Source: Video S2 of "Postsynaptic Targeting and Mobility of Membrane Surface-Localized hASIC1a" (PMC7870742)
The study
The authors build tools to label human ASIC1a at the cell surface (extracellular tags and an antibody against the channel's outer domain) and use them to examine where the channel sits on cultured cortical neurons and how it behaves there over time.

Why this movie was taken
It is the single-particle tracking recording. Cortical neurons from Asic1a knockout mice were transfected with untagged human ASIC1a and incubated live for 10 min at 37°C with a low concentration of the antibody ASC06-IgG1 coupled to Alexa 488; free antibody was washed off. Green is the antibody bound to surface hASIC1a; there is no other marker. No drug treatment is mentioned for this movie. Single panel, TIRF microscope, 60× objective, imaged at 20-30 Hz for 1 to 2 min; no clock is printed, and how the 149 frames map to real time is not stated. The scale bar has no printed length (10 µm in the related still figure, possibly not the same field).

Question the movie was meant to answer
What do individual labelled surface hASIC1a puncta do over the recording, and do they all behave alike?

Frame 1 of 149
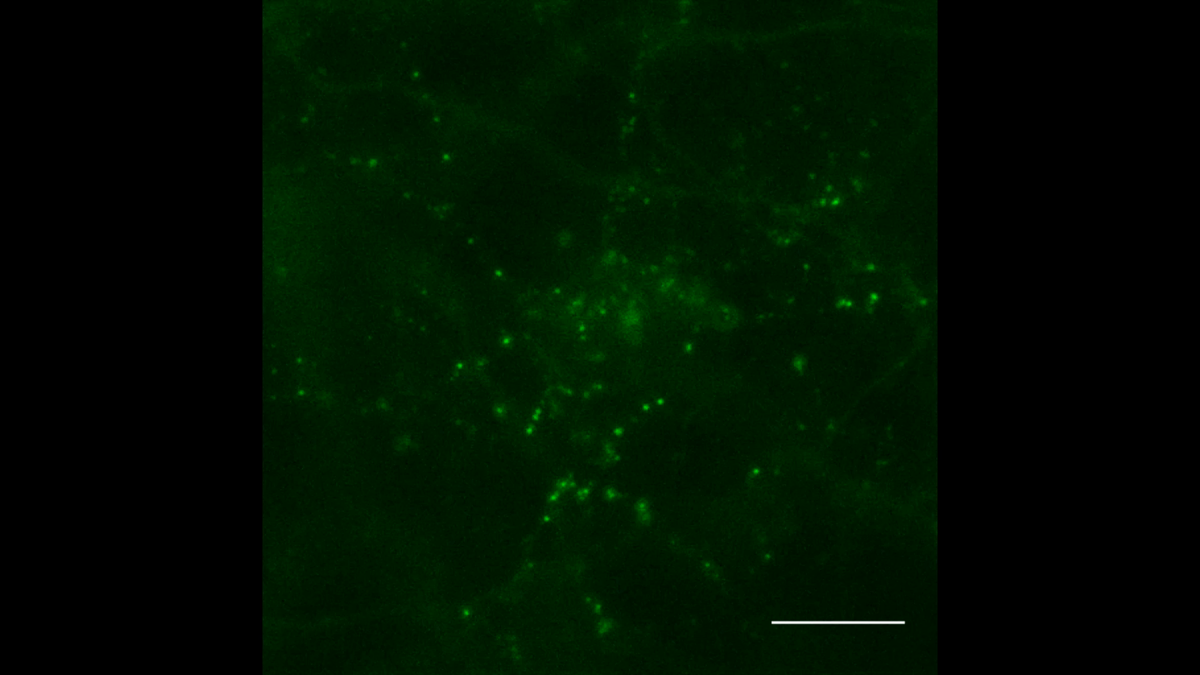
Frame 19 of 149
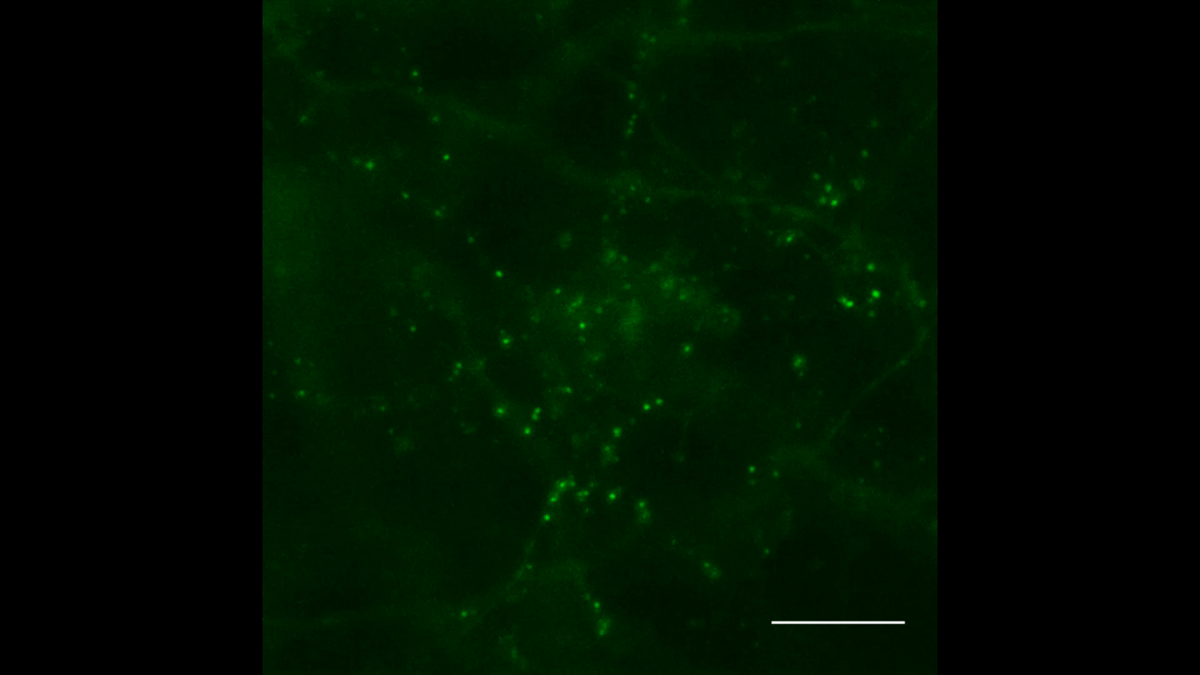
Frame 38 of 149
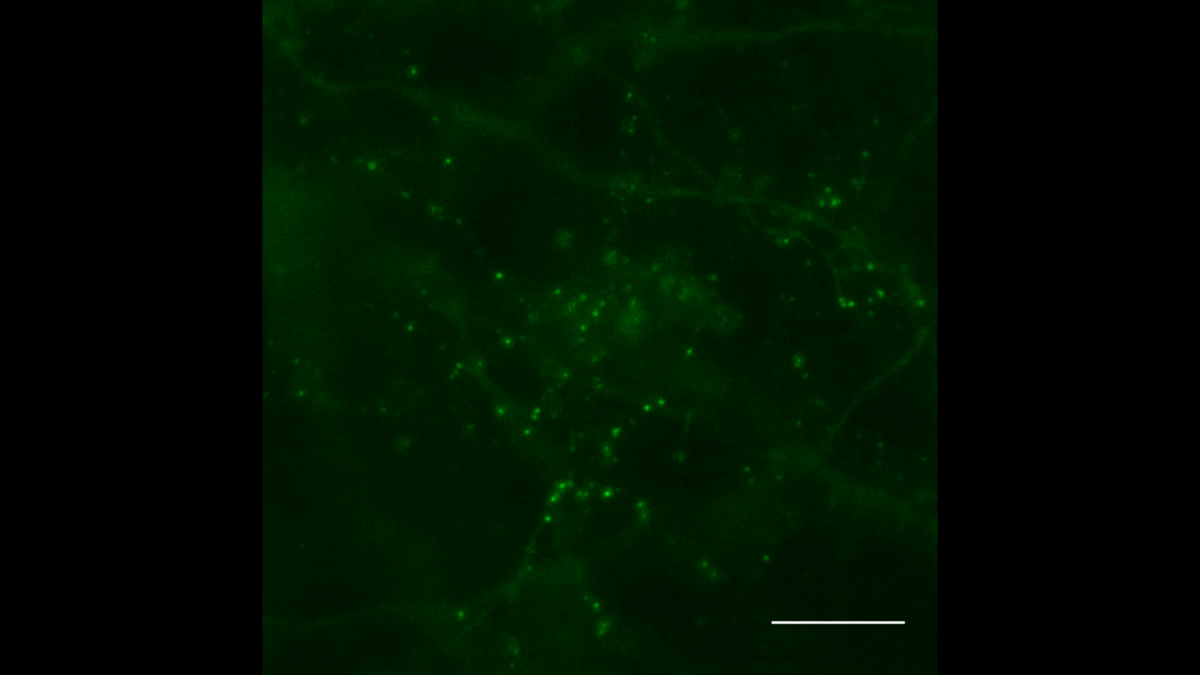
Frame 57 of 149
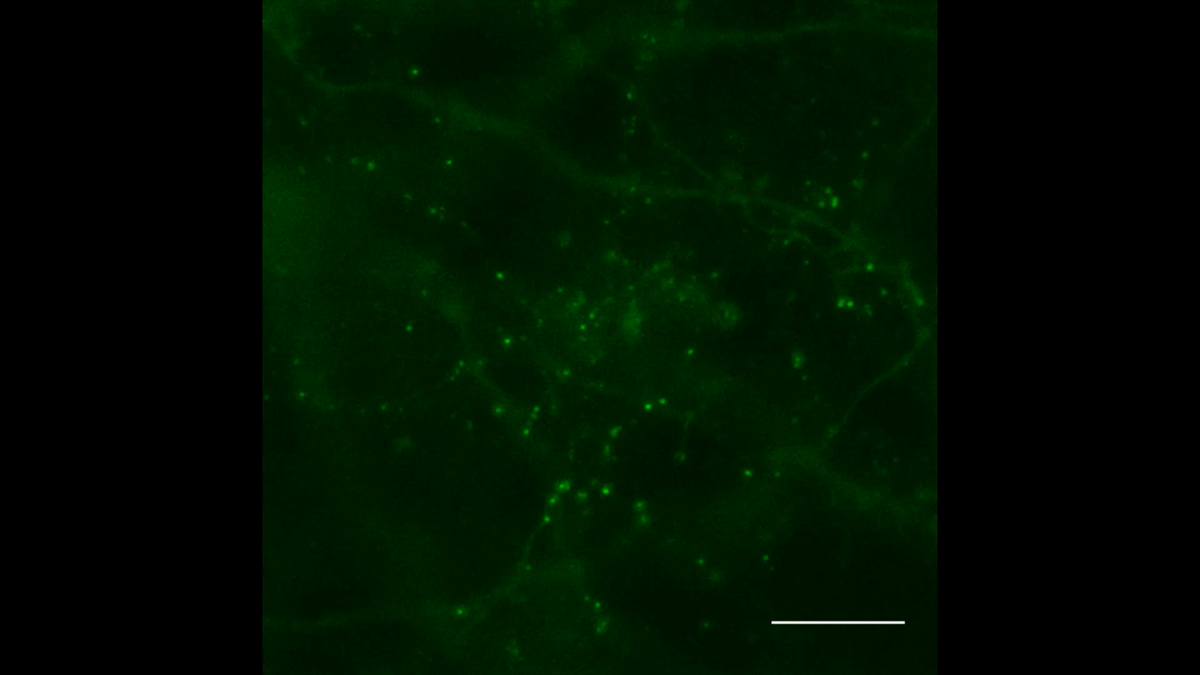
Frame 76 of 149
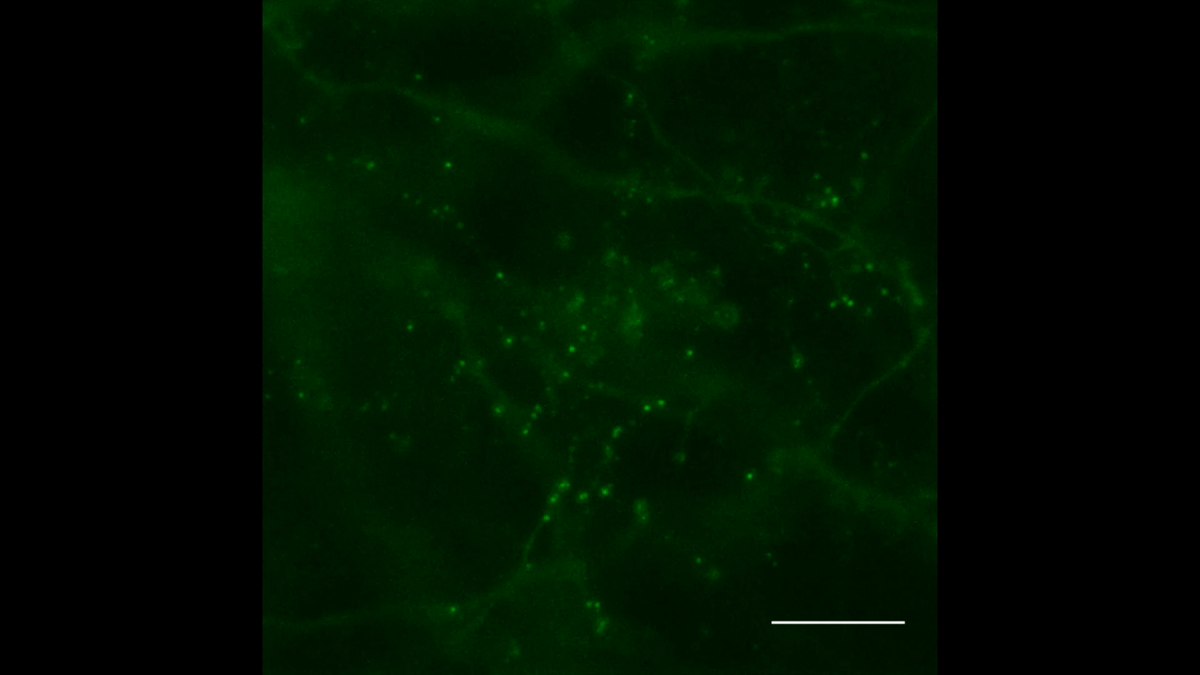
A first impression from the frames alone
The patch traveller is parked and brightens before it leaves, then passes back through its old parking site without stopping. Seen: a dim punctum just to the upper right of the stationary neighbour is present from the first frames, creeps slightly toward it, and is clearly brighter by about frames 38 to 47. It leaves past the neighbour between 60 and 76, reverses sharply, passes the neighbour again around 81, crosses near its starting site around 89 to 95 and stops farther into the patch by about 98. The notes describe the runs but not the long dwell, the brightening before departure, or the overshoot. Inference: if the starting site were a fixed membrane trap, recapture there might be expected. Passing through suits a cargo on a track, such as an endosome that gathered labelled channel or moved closer to the glass before engaging motors. Identity in this crowded area is the main weakness.

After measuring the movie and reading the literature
A channel cluster parks, runs, reverses, parks again
In one event, a labelled clump of acid-sensing channels creeps for about 60 frames, dashes away, turns round and comes back past its old spot, slowing there for about four frames before parking further on; its brightness fluctuates but is back near its starting level when it leaves.

The tests that would settle the mechanism cannot be run here: there is no surface quench, endosome or microtubule marker, or original frame rate. What follows is 1 event in 1 cell in 1 movie.

Seen: a cluster of antibody-labelled ASIC1a on the soma-like patch creeps for 60 frames (net 13 px), runs 37 px past a stationary neighbour, reverses at frames 76-77, returns 66 px by frame 100 and parks farther on. The field drifts by at most about 0.4 px.

Two parts of the first reading fail. It does not brighten just before leaving: amplitude is 75 at the start, 52 at frames 14-19, 94 at 38-46 and 70 at 55-60, and 23% of control puncta vary as much. It does not pass its old site at constant speed: at frames 91-94 it covers 3.0 px in three frames, the slowest of 21 windows on the return, with two localisers.

Some results go against my own account. Six of the 21 windows lie near the old site, so the slowest falling there has a chance of about 0.29; recapture is therefore not shown, and neither is its absence. The early dip is not a field-wide compression step (6 of 42 controls up, 2 of 42 down). Speed does not predict brightness within the mobile phase (rho 0.08). Identity is probable only: the spot overlaps the neighbour at 64-66, jumps at 80-81 and nearly vanishes at 86-88.

Inferred, about 60%: ordinary run-pause-reversal transport of an endosome-like cargo, after 10 min of live labelling at 37 C. Surface receptors can also move directionally, so internal versus surface is open. The movement pattern is well known for vesicles, endosomes and lysosomes.

The source paper appears to plot this path in Fig. 6B panel 2, with equal scale in both axes from hand-read landmarks, knots at the dwell positions, and a colour change at about the frame 86-88 fade. Its text says only that some particles show long-range transport. Figs S3, S4 and 7 do not show the time course. What remains new is the order of events in one cargo.

A stricter search recovered this runner and flagged three other directed stretches that I did not verify. The other movie cannot test repetition. The informative experiment is an acid strip or surface quench with Rab or microtubule markers at the original frame rate.

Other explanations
1. Directed movement of surface channel in the membrane (about 20%). FOR: label applied to surface channel; EphB2 shows short directed bouts on the neuronal surface. AGAINST: a long two-way curved path; EphB2 bouts lasted about 0.1 s, though frame timing here is unknown.
2. Different particles outbound and returning, or a hand-over at the dim gap (about 15%). FOR: overlap at 64-66, jump at 80-81, fade at 86-88, and the authors' trace changes colour at about the fade. AGAINST: one bright spot reaches the turn and one leaves it; the kymograph is a continuous V.
3. Re-trapping at a fixed site: compatible with the slowing at 91-94, but 1 event and chance about 0.29. Neither trap nor no-trap is shown.
4. Gathering channel, or approaching the glass, before engaging motors. AGAINST: brightness has fallen back by departure. Not excluded as a source of fluctuation.
5. Drift or codec artefact as the cause of the motion: rejected (drift at most about 0.4 px; 2-18% identical pixels per step). Local codec effects on brightness remain possible.

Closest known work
Nearest: PMC7870742 (source; passages and Figs 6, 7, S3, S4 opened): the same path apparently plotted as long-range movement. Left as new: only its time order in one cargo (creep, run, reversal, slowing, parking) and the brightness course.
PMC10662051 (passages opened): reconstituted vesicles show runs, pauses, reversals; same pattern, in vitro.
PMC6669925 (passages opened): dendritic lysosomes stop, reverse or anchor at actin patches; different cargo.
PMC3167862 (passages opened): Rab5 endosomes alternate rests and runs; HeLa and RPE cells.
PMC10035078 (passage opened): bidirectional late endosomes in dendrites.
PMC6297241 (passages opened): directed surface motion of EphB2, the surface rival, with a surface-only probe.
PMC3018362 (abstract opening only): ASIC1a and PICK1; no live cargo motion mentioned there.

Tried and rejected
Brightening as a lead-up to departure. Drift and frozen pixels as the cause of motion. Field-wide compression step at 14-19: not supported, 6 of 42 up and 2 of 42 down. Motion blur as sole cause of dimming: not supported. Old-site recapture: not shown. Other travellers: the first linking was contaminated by the scale bar; the stricter one gave 238 tracks of at least 9 frames and 6 distinct directed stretches, 3 of them this runner (so the method finds a visible case) and 3 elsewhere, near (446,171), (583,385) and (565,385), not verified by eye. Physical speed not given.

